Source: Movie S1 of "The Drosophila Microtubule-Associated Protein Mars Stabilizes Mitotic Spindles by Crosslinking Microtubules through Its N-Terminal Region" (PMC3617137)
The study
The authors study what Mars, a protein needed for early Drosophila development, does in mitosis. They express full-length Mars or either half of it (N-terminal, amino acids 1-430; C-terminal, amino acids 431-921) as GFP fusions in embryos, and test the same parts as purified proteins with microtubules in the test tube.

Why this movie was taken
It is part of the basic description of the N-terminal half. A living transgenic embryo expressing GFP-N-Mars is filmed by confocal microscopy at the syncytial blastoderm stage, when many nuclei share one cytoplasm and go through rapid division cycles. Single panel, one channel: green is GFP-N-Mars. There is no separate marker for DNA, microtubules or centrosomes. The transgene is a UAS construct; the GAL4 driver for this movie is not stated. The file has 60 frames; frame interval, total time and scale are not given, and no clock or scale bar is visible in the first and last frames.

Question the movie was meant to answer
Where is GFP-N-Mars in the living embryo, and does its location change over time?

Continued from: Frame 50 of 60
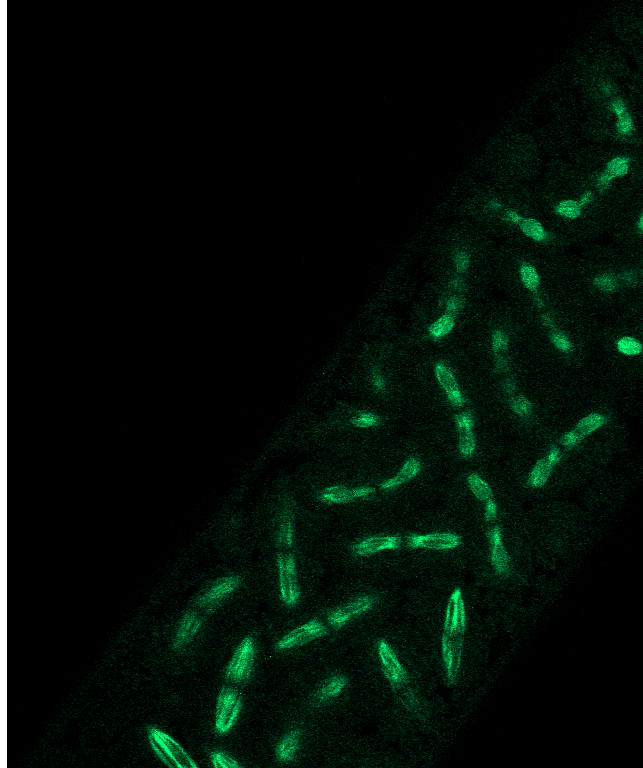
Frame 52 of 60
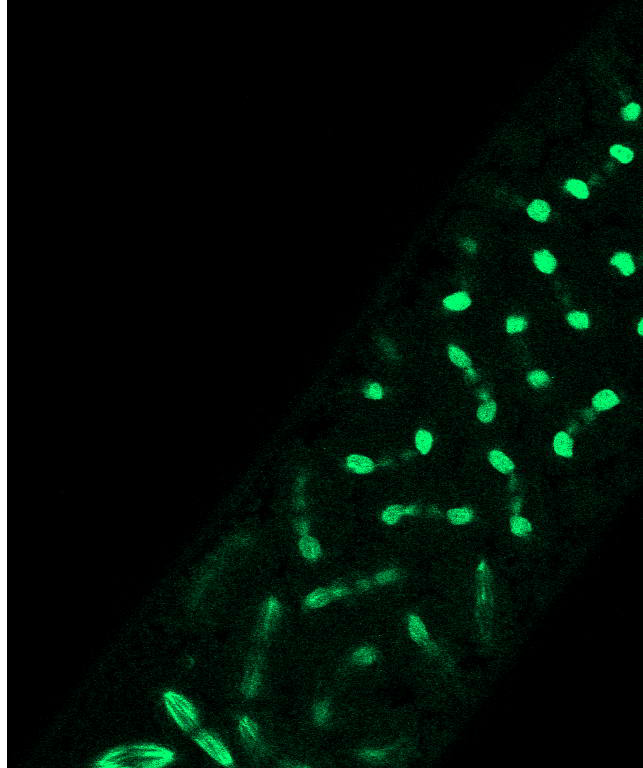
The daughter nuclei are re-forming in a wave, and GFP-N-Mars is filling them rapidly. Mid-array half-spindles, whose hollow ends probably enclosed chromatids two frames ago, first become soft ovals and then bright, evenly filled bodies. Leading nuclei brighten strongly too, without obvious swelling, so the fragment's concentration must be rising. Import through a newly sealed envelope remains the best explanation, though chromatin binding could help retain it.

The fibres between daughters fade to weak beads on either side of the midzone, and in the leading pairs they are almost gone, consistent with spindle disassembly and release of the fragment. The labelled pairs no longer lengthen and many get slightly shorter, mainly as signal leaves the outer spindle ends; that need not mean sisters move back together.

Trailing spindles are dimming in turn, while the hindmost still carry bright bundles, one with a clear equatorial gap. Trailing structures now travel farther than leading ones, so joint drift has become compression of the array, again suggesting cell-cycle-linked cortical flow.

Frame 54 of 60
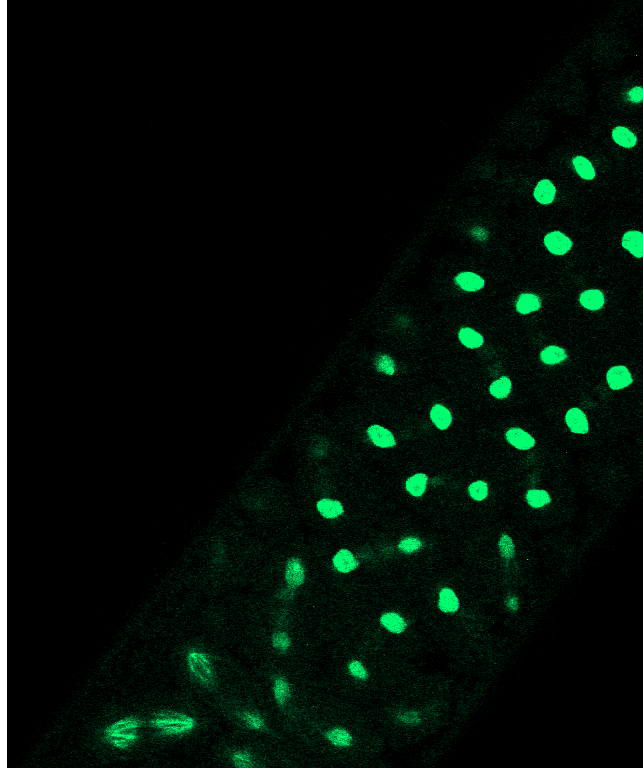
The daughter nuclei are re-forming across almost the whole array, and GFP-N-Mars keeps concentrating inside them. Leading and mid-array nuclei brighten further while their outlines smooth and become slightly larger, so the earlier filling without obvious swelling is giving way to probable expansion. Import behind a sealed envelope explains both, though near-saturated signal may exaggerate size and hide internal chromatin detail. The beads between sisters almost vanish, as expected once midzone microtubules disassemble.

Exit from mitosis has now reached the hindmost spindles. One goes from continuous bright bundles to two dimmer, splayed halves with hollow interiors, probably making room for chromatids; slightly ahead of it, other half-spindles have condensed into filled ovals. The same sequence therefore repeats at each position.

Several sister pairs draw about 5% closer, centre to centre. The array compresses by a similar amount as trailing nuclei again outrun leading ones, so cortical flow, possibly with relaxation after midzone loss, may account for it.

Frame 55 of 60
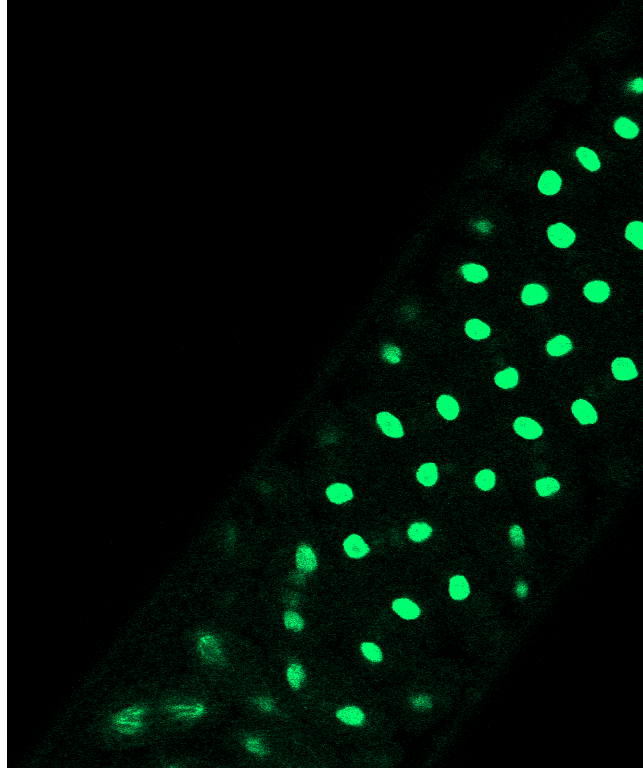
The last spindles are now disassembling while the daughter nuclei ahead of them keep importing GFP-N-Mars. The hindmost spindle loses its bright bundles to a dimmer, blurred signal as its halves move further apart, so late spindle elongation and release of the fragment overlap there. No filled nuclei have appeared in it, which places release before re-accumulation, as in the earlier-exiting regions. Just ahead, late-filling nuclei become brighter and rounder, and their linking beads fade. Leading nuclei smooth and perhaps swell slightly, as expected behind sealed envelopes.

Several sister pairs draw another 3–9% closer, including some lying across the embryo, while some neighbouring non-sisters stay equally spaced or separate. Array compression alone, about 2%, does not explain this well. The earlier note probably gave cortical flow too much weight: sisters may recoil as the midzone that pushed them apart disappears. Trailing nuclei still move roughly twice as far as leading ones, so compression continues too.

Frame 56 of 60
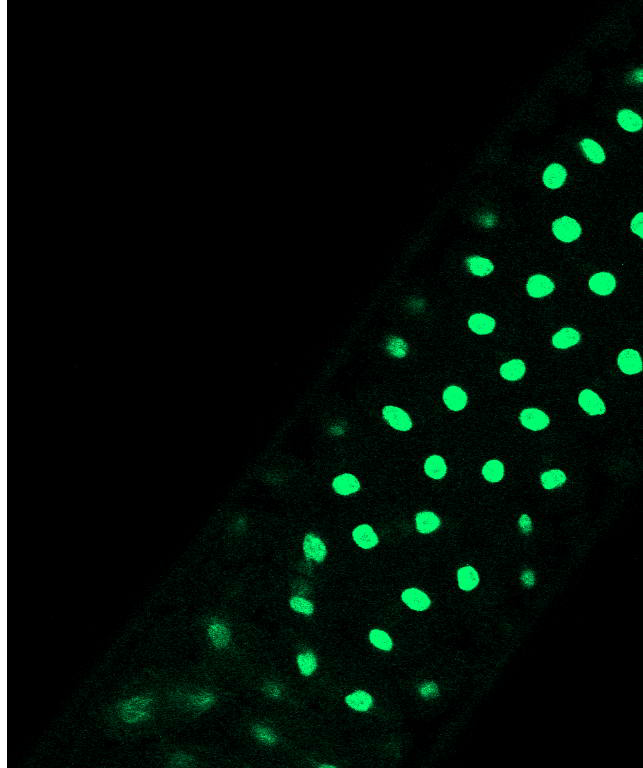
The hindmost spindle is now losing its fibres, completing the wave of spindle breakdown across the visible array. Its remaining GFP-N-Mars bundles give way to two dim, blurred halves, one a hollow oval, and these lie somewhat further apart, so elongation had not quite finished. Still no bright nucleus has formed there. Just ahead of it, a splayed half has become a soft, filled oval, the step that earlier-exiting regions took as import probably resumed, and other late-filling nuclei brighten and sharpen.

Leading nuclei change little beyond slight rounding, as expected for early interphase nuclei behind closed envelopes, though near-saturation would hide further import.

Several trailing sister pairs close by another 2–6%, but many leading and mid-array pairs now hold their spacing. A brief recoil after local midzone loss would fit, but trailing nuclei still travel almost twice as far as leading ones, so array compression probably accounts for some of the closing.

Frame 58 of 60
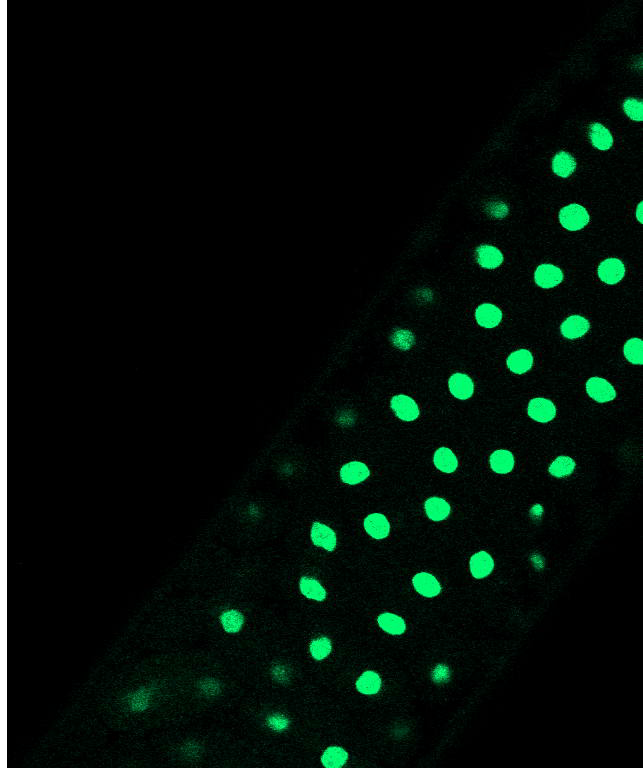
The wave of nuclear re-formation is reaching the back of the array. In the hindmost spindle, GFP-N-Mars begins to gather in one half as a small, brighter core, while its partner is a dim, rounded body. Faint haze surrounds both, probably fragment released from microtubules but not yet imported. Just ahead, the former splayed half has become a compact, filled, much brighter nucleus. It rounds up and shortens slightly as it fills, so chromatin compaction or loss of surrounding spindle signal probably outweighs swelling at this step.

Further forward, nuclei become rounder and most slightly larger, supporting closed envelopes and continued import in early interphase. The last visible link between late sisters fades as that pair draws about 6% closer. Most other traced sisters also close by 1–4%, although neighbouring non-sisters do not, so the approach is small but general and not confined to pairs that have just lost their midzone; relaxation of the surrounding cytoskeleton is a possible cause.

Trailing nuclei now travel only about a third farther than leading ones, and the hindmost spindle lags, so compression is easing.

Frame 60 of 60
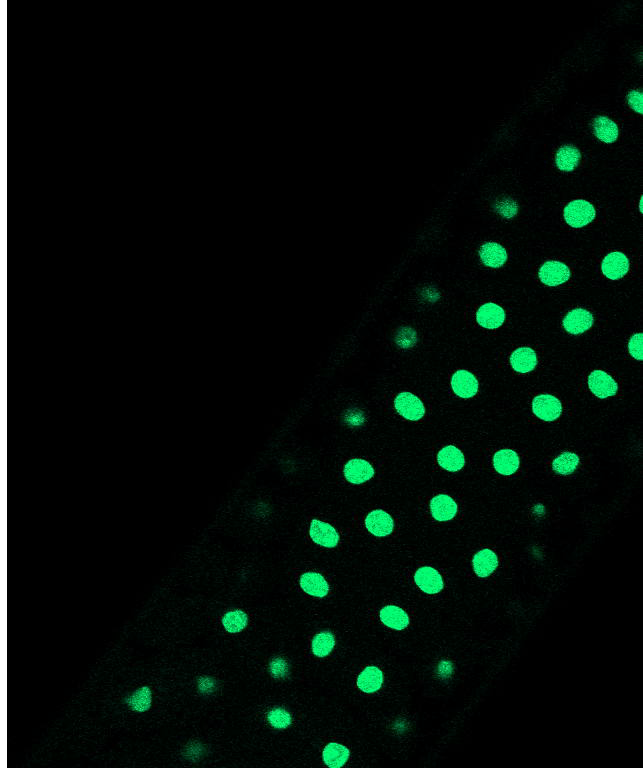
The last nuclei are re-forming, returning the visible array to an interphase-like state. In the hindmost pair, the haze around the old spindle clears while one half becomes a bright, still tapered nucleus and its partner a smaller compact one, so GFP-N-Mars is probably being imported from the released pool. These sisters draw about 5% closer, like most other pairs.

Ahead of them, nuclei round up and widen by roughly 3–6%, the start of a new interphase swelling behind closed envelopes. Their fill looks fainter and grainier, but nuclei, cytoplasm and the embryo's edge all drop together in a single frame and the nuclei then hold steady. That is a detector change, so it gives no evidence of dilution, and it also exaggerates how fast the haze clears. Most nuclei now drift at similar, falling speeds, so compression has ended.

GFP-N-Mars has thus gone from nucleus to spindle and back, in step with local mitotic stage. Without a DNA or envelope marker, import remains the best explanation of its return rather than a proven one.

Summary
The syncytial embryo takes its nuclei through one nearly synchronous division in shared cytoplasm, and GFP-N-Mars changes compartment with each mitotic stage. Times are frame numbers, because the interval is unknown. In interphase (frames 1–20) the nuclei concentrate the fragment, probably by import, and swell by about a fifth in width, most of it by frame 12; foci appear inside them by frame 20. By frame 27 mitosis is entering as a wave: the foci fade, polar caps form, probably where envelopes open near the centrosomes, and some fragment leaks into the cytoplasm. By frame 31 fibres bridge the nuclei, and by frame 39 metaphase-like spindles carry the fragment along discrete bundles. In anaphase (about frames 44–50) the spindles lengthen and their equators clear of fragment; the half-spindles then dim while the cytoplasm around them brightens. From frame 50 the daughter nuclei refill, the cytoplasm darkens again and midzone beads fade. The hindmost pair refills last, by frame 60, when the nuclei are smaller and more numerous than in frame 1. Falling Cdk1 activity probably drives release from microtubules, with renewed import behind resealed envelopes, but neither was measured.

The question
GFP-N-Mars is nuclear in interphase, moves to the spindle in mitosis and returns to the daughter nuclei, so its location clearly changes over time. Frames 1 and 12 show filled nuclei in nearly dark cytoplasm, frames 27–31 the transfer, frame 39 fibrous spindles, frames 46–52 equatorial clearing and refilling, and frame 60 the restored nuclear pattern. The movie answers this clearly at the level of nucleus and spindle. It answers only partly at finer scale: without DNA, tubulin or envelope markers, it cannot settle chromatin binding, microtubule type or import. Nor does it show whether spindle binding is direct, since endogenous Mars could help. Brightness also jumps across the whole image at several frames (clearest at 43 and 59), so amounts cannot be compared across those steps.

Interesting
1. Interphase nuclei form compact foci that disappear as mitosis begins (frames 15–27). The fragment may collect in heterochromatin or another subnuclear domain. I am fairly confident that the foci are real, since they keep their place from frame to frame, but not of their identity. Co-imaging with histone-RFP and HP1 would test this.

2. The fragment passes through the cytoplasm between spindle and daughter nucleus. From frame 43 to 53 the cytoplasm brightens first around the spindles that enter anaphase first and later around the trailing ones, then darkens as the local nuclei fill. I am confident of this order, because the two ends change at different times, which a detector change cannot produce. Loss of microtubule binding as Cdk1 activity falls is a guess. FRAP, phosphosite mutants and a Cdk1 sensor, with tubulin as reference, would test it.

3. The nuclear array stretches in interphase, by up to about 2% per frame, and stops by frame 21. It shortens as mitosis begins, stretches again in anaphase and compresses at exit. In other work, nuclei shift collectively along the embryo after metaphase and anaphase onset (PMC3813724), so flow linked to the cell cycle is likely. I am moderately confident, since embryo roll contributes. Tracking yolk and cortical myosin in 3D, with and without myosin inhibition, would separate these.

